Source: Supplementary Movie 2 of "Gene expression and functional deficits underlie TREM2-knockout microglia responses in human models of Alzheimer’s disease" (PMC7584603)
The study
The authors make human microglia from induced pluripotent stem cells, either wild type (WT) or with the TREM2 gene knocked out by CRISPR, and compare their survival, uptake of material, migration and signalling.

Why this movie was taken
It is one of two calcium movies in the test of the chemokine SDF-1α, a ligand of the receptor CXCR4. Cultured microglia carry two calcium dyes: Fluo-4 (green, brighter when cytosolic calcium rises) and Fura-Red (red, dimmer when calcium rises), so a rise shifts a cell from red towards green. SDF-1α (250 ng/mL in the figure) is given in calcium-free buffer; the moment of addition is not stated. File order suggests TREM2 knockout cells, but no label confirms the genotype. Single panel, one confocal plane, room temperature. The clock runs 00:00 to 01:59 over 120 frames, about 1 s apart; the methods say 20 frames per minute, which does not match. The length of the green scale bar is not given.

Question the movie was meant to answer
Does cytosolic calcium change in these microglia during SDF-1α treatment, and if so in which cells and when?

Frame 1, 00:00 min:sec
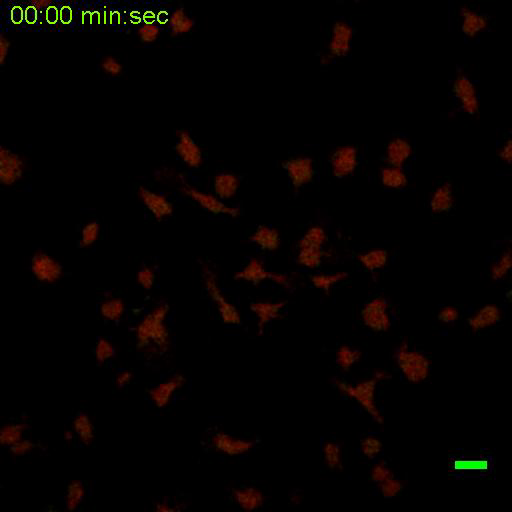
These are human microglia made from iPSCs, sparsely plated: some are compact and rounded, others elongated or drawn out into two or three short processes, as expected of motile, surface-probing phagocytes. SDF-1α is a guidance cue for such cells. In other leukocytes, it binds CXCR4, a Gi-coupled receptor whose freed Gβγ subunits activate phospholipase Cβ; the resulting IP3 opens channels in the endoplasmic reticulum, and calcium floods the cytosol until SERCA and plasma-membrane pumps clear it. Because the buffer lacks calcium, any rise here should come mainly from internal stores, with little refilling from outside, so a response would probably be brief. The experiment asks whether these cells, possibly lacking TREM2, can still make that signal. TREM2 signals through DAP12 and Syk, so its loss might alter CXCR4 signalling or receptor abundance, but one movie cannot show which.

At the start the population looks quiet: Fura-Red dominates in essentially every cell body and process while Fluo-4 stays faint, the pattern of low cytosolic calcium. A few cells show slightly more Fluo-4, which may be uneven dye loading rather than higher calcium. No cell stands out as active, so this frame serves as the baseline, presumably before SDF-1α arrives.

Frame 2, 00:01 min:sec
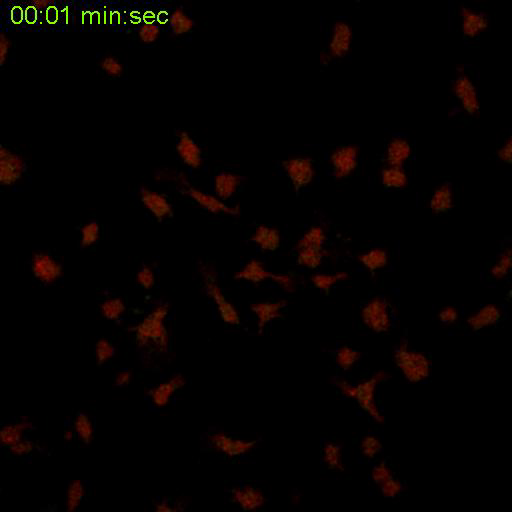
The microglia remain at rest: over this second, Fura-Red still dominates every cell body and process, and no cell shows Fluo-4 brightening with matching Fura-Red dimming, the paired shift a real calcium rise should produce. Pumps and leaks across the endoplasmic reticulum and plasma membrane are probably in balance, holding cytosolic calcium low. The speckled differences within cells are no larger than detector noise, so they set the level a true response must exceed.

The few cells with slightly more Fluo-4 keep about the same dye balance, which fits uneven loading, although one second is too short to exclude a slow or sustained elevation. The cells also hold their shapes, including the three-pronged one, as expected when protrusions remodel over tens of seconds to minutes. This stillness says nothing yet about CXCR4 competence, since SDF-1α may not have been added.

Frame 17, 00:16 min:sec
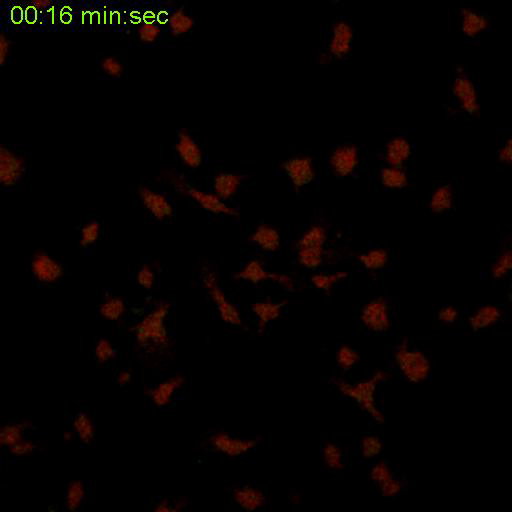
The microglia stay at rest for another 15 seconds. Fura-Red still dominates in every cell, and no cell body or process shows a lasting Fluo-4 rise with matching Fura-Red loss; the small differences come and go like noise. No cell fires a visible spontaneous transient either, so the endoplasmic reticulum is probably holding its calcium, with IP3 receptors mostly closed. The calcium-free buffer has not visibly disturbed that balance. A brief or very local release could still be missed in this single, dim plane.

The slightly Fluo-4-rich cells neither spike nor decay clearly, which favours uneven dye loading over a passing signal, though a steady calcium difference remains possible. The cells also keep their outlines and positions, with no clear extension or retraction. In other leukocytes, CXCR4 usually raises calcium within seconds to tens of seconds of ligand arrival, so SDF-1α has probably not reached these cells yet; non-response cannot be excluded.

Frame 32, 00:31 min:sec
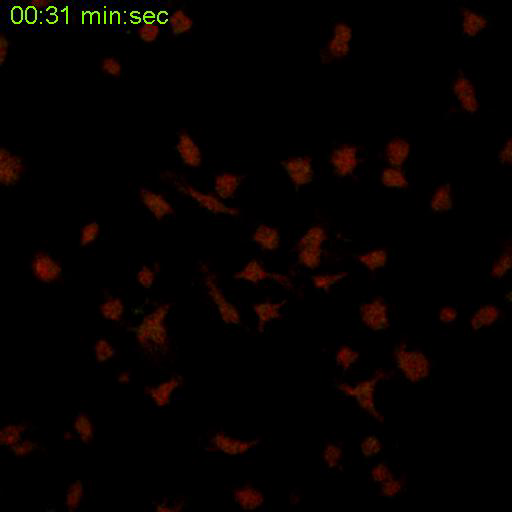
One microglial cell breaks the quiet: a small rounded cell beside the large, spread cell fires a brief calcium transient. Its Fluo-4 creeps up at about 20–21 s, then jumps to its peak at 22 s, more than nine times its resting level, while Fura-Red dims by about a fifth. Fluo-4 has lost more than half of that rise by 24 s and is back near rest by about 28 s. The opposite dye changes argue against a focus shift, and the lack of calcium outside points to release from the endoplasmic reticulum, probably through IP3 receptors. The slow creep before the jump fits calcium-sensitive receptors recruiting one another, and the quick return suggests clearance by SERCA and plasma-membrane pumps.

Its neighbours, including the spread cell, stay at baseline, so the signal does not visibly pass to them. A lone transient looks more like spontaneous activity than a shared response to SDF-1α, though one early or unusually sensitive responder is possible. It does show that at least this cell has releasable stores and that the dyes can report their release, so the others' silence is more informative.

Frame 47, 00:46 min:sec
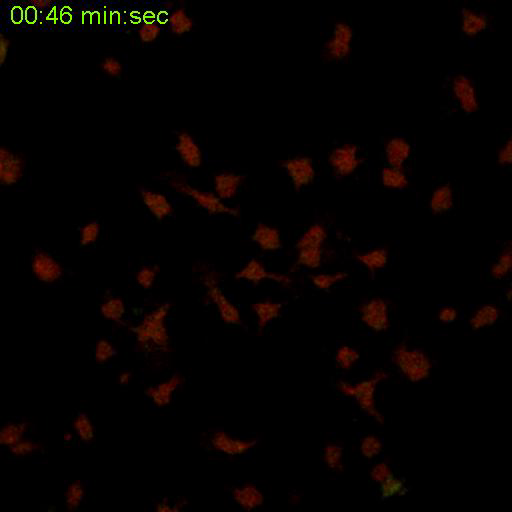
The microglia shift from near-silence to a scattered burst of calcium signalling: six of about fifty cells fire between 35 and 46 s, while the rest stay quiet. A small oval cell jumps at 35 s; a small rounded cell and its neighbour peak together at 38 s, and the soma of a process-bearing cell at 39 s. One of a touching pair peaks at 40–41 s, and a cell cut off by the edge of the view at 43 s. The first four are near baseline by 44 s and the edge cell is fading at 46 s, but the pair's responder, after losing about three-quarters of its rise, turns upward again at 46 s.

In the process-bearing cell, calcium rises first in the process and the thin veil at its tip, at 37 s, and reaches its somatic peak two seconds later. The process also clears earlier. The signal may therefore start where the cell probes its surroundings, then spread to or recruit stores in the soma. In brain slices, microglial processes also fire more often than somata (PMC10791787).

This clustering makes SDF-1α arrival at about 33–35 s plausible: in the experiment's other movie, many cells rise abruptly at that clock time. Staggered onsets here could reflect weak or unequal CXCR4 drive, though some spontaneous firing remains possible. The pair's silent partner argues against simple spread by contact.

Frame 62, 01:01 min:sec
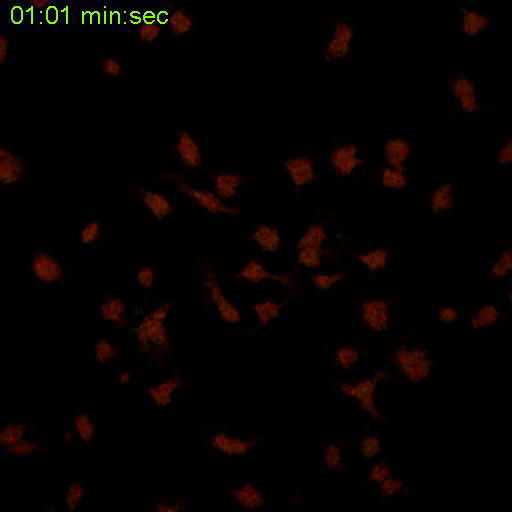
The responding cell of the touching pair releases calcium a second time before the microglia return to rest. Its Fluo-4 fell to about a third of the first peak by 45 s, then climbs to a second peak at 47 s as high as the first, loses half of it by 48 s, and is near resting balance by about 52–54 s. Two separate peaks about six seconds apart look like a short calcium oscillation, probably from IP3 receptors opening, closing and reopening while IP3 stays raised. The equal second peak also means that the first did not exhaust the store, even with no calcium outside to refill it. Its partner never shows a clear transient, so repeated release still does not visibly cross the contact.

The edge cell recovers by about 50 s, and no other cell fires. No responder keeps a raised plateau, as expected when store-operated entry cannot sustain a signal and calcium pumped out is lost; CXCR4 desensitization could add to the silence. If SDF-1α triggered the burst, it drove only a minority of cells, perhaps those with more CXCR4 or fuller stores.

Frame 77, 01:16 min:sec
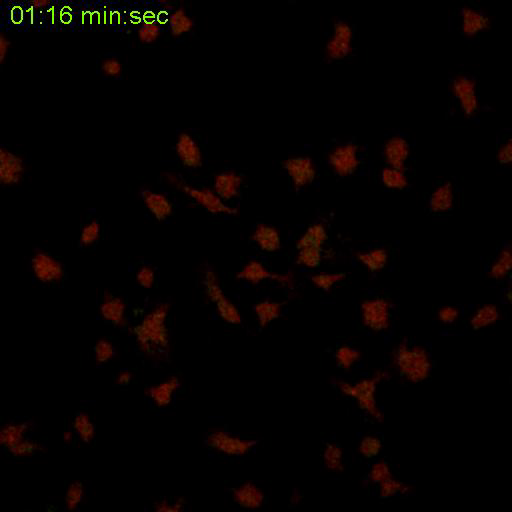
The microglia stay mostly at rest, but one rounded cell beside the central touching pair drifts upward without firing. Its Fluo-4 rises to about 40% above its resting level between roughly 01:02 and 01:12, then settles back by about 01:16, with no matching Fura-Red loss. It could be a small, sustained leak or release that never recruits enough IP3 receptors to ignite a full transient. Because Fura-Red does not follow, a change in cell thickness or focus is also possible.

At 01:14–01:16 one member of the touching pair begins to gain Fluo-4, mostly along the flank next to its partner. Fura-Red has not yet dimmed, so this is at most the slow foot of a release. The partner shows no separate rise, so there is no sign of shared onset.

No second population-wide wave follows the burst, so any CXCR4 drive has become too weak to ignite most cells, or most never responded. The cells do not migrate, but some remodel: the small rounded cell that fired first and the large rounded cell near the larger three-pronged cell both spread slowly outward. The large one never fired, so this spreading does not need a visible calcium transient.

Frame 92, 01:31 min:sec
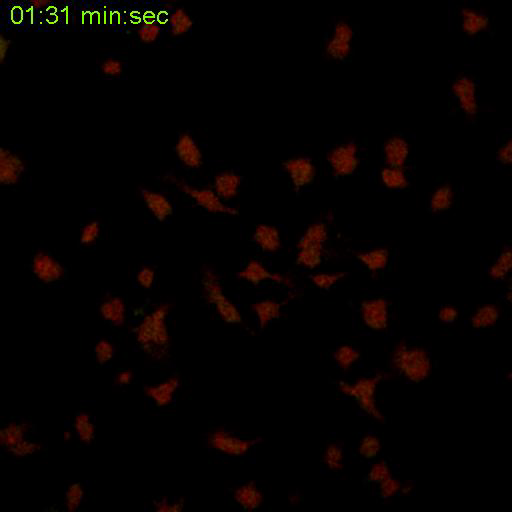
One cell of the central touching pair completes a calcium transient. Its Fluo-4 climbs slowly for some four seconds, jumps at 01:18, peaks at 01:19, is halved by about 01:20 and is near baseline by 01:24. Fura-Red dims only slightly, but a roughly five-fold Fluo-4 rise with almost unchanged Fura-Red is still hard to explain by focus. The signal is strongest along the flank next to the partner, reaches thin extensions on two sides, and looks more even as it fades. That could reflect local store release followed by diffusion, or simply uneven cell thickness.

The partner keeps its Fura-Red dominance even with a bright neighbour against it, so contact again fails to pass the signal on visibly, favouring cell-autonomous IP3 release.

From about 01:30 the cell cut off by the edge of the view gains Fluo-4 again. It is the same cell that fired at 43 s, so it is entering a second release some 50 seconds after its first. Its store must therefore have kept, or recaptured through SERCA, enough calcium to release again without any outside. The rest stay quiet. Such scattered, late firing fits spontaneous activity or low-level CXCR4 drive in a few excitable cells.

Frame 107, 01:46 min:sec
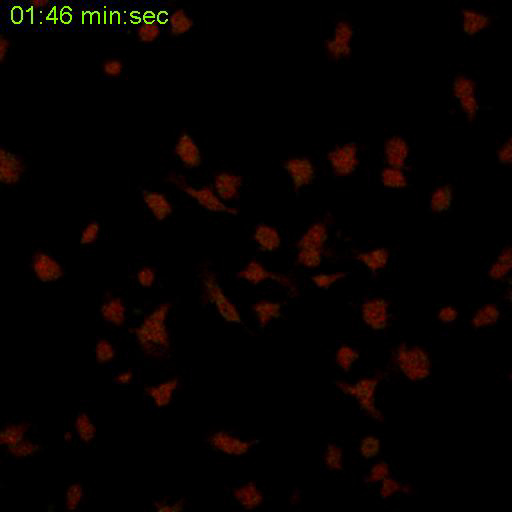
The edge cell completes its second calcium transient. Its Fluo-4 holds at a low, raised level from about 01:31 to 01:33, then surges to a peak at 01:35, falls to half within about a second and is near rest by 01:38. Fura-Red is only modestly lower, by up to a fifth. The slow ramp before the surge fits a few IP3 receptors leaking calcium until the release feeds on itself. The peak is about as high as this cell's first, at 43 s, so calcium-free buffer had not visibly run its store down. Because the view cuts off most of this cell, spread through the soma cannot be judged.

No other microglial cell shows a clear, lasting shift. The small rounded cell that looks somewhat richer in Fluo-4 near the bottom of the culture keeps that balance throughout, fitting uneven dye loading or a steady calcium difference. With only one cell active, there is still no second coordinated wave.

Meanwhile the large rounded cell pushes a faint, thin veil toward the process of its three-pronged neighbour. Neither cell fires, so this surface probing proceeds without a visible calcium transient.

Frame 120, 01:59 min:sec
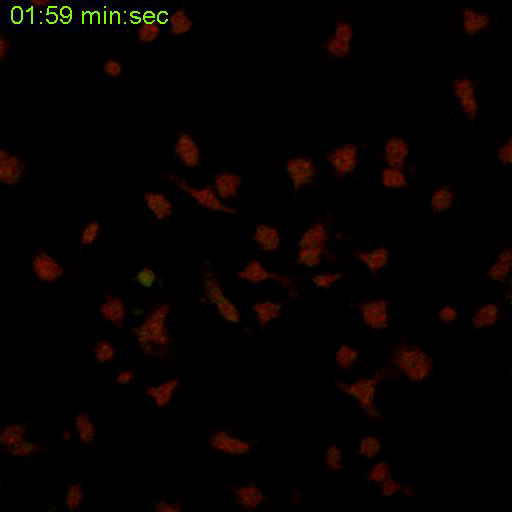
A small rounded microglial cell fires a strong, fast calcium transient as the recording ends. Its Fluo-4 creeps up from about 01:53, jumps several-fold at 01:56 and peaks at 01:57, while Fura-Red dims by about 15%. At 01:59 Fluo-4 has lost more than half of its rise, so clearance is well under way but full recovery is not recorded. At its peak, Fluo-4 also reveals fine processes barely visible at rest, so calcium probably reaches them too. With no calcium outside, store release through IP3 receptors remains the likely source, and this cell's store was still releasable after two minutes.

The other cells show no matching shift. The 22 s responder, a separate cell on the same side of the large, spread cell, stays at rest, so this is a first visible firing rather than a repeat. Meanwhile the large rounded cell's thin veil has reached the process of its three-pronged neighbour.

Altogether the movie shows eleven brief transients in nine cells, seven of them between 35 and 48 s, among a mostly silent population. Two cells fired twice. These microglia can release stored calcium, and the cluster probably marks SDF-1α, but without the addition time, a confirmed genotype or an unstimulated control, stimulated and spontaneous release cannot be fully separated here.

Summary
These iPSC-derived microglia rest with low cytosolic calcium, and a few cells briefly release what is probably stored calcium. In other leukocytes, SDF-1α acts through CXCR4, Gi, phospholipase Cβ and IP3 to open endoplasmic-reticulum channels; pumps then clear the calcium. In calcium-free buffer, stores are the likely source here too, although this movie does not test the pathway.

The culture was quiet until one small rounded cell fired at 00:22. Six of about fifty cells then fired with staggered peaks between 00:35 and 00:43. One of them, in a touching pair, fired again at 00:47, and all had recovered by about 00:54. Single cells fired at 01:19 (one of the central pair), 01:35 (the cell at the edge of the view, which had already fired at 00:43) and 01:57 (another small rounded cell, still elevated at 01:59). That makes eleven transients in nine cells. Fluo-4 rose about five- to twelve-fold while Fura-Red fell by a fifth or less, and the peaks lasted about 2–4 s at half height. No sustained plateau appeared and no cell migrated, though some spread slowly.

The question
Partly answered. Cytosolic calcium does change, but briefly and in a minority of cells: at 00:22, in six cells from 00:35 to 00:48, and in single cells at 01:19, 01:35 and 01:57. The frames at 00:00, 00:16 and 01:01 show rest.

The cluster is probably a weak response to SDF-1α. In the experiment's other movie, about a fifth of the cells rise together at 00:33–00:35 and many stay elevated for tens of seconds, which suggests addition just before that clock time in both. A few cells there also fire earlier, so lone transients such as the one at 00:22 are probably spontaneous. The fewer, shorter, less synchronous responses here would fit reduced CXCR4 signalling in knockout cells, but the genotype is unlabelled, this is one field each, and no vehicle control is shown. If the stated frame rate is right, all intervals are about three times longer.

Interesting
First, in the process-bearing cell calcium rose in the process and its tip veil at 00:37, two seconds before the somatic peak at 00:39. The signal may begin at the probing edge, where receptors or IP3 could reach threshold first. Confidence is moderate for the order and low for the cause, from one cell. Faster imaging with local SDF-1α puffs on process or soma would test it.

Second, two cells fired twice, six and 52 seconds apart, with second peaks as high as the first. Without outside calcium, their stores must keep or recapture most of what they release, so falling IP3 or receptor desensitization, rather than empty stores, may explain the later quiet. Confidence is moderate. Blocking SERCA between transients, and measuring ionomycin-releasable calcium afterwards, would test it. In both touching pairs the partner stayed silent, which favours cell-autonomous release.

Third, the large rounded cell that never fired enlarged its outline by about 30% and pushed a thin veil to its three-pronged neighbour by 01:59. Surface probing may not need a visible calcium transient. Confidence is moderate for the spreading, but low for independence, because small local signals could be missed. Z-stacks with a membrane marker, with and without BAPTA-AM, would test it.

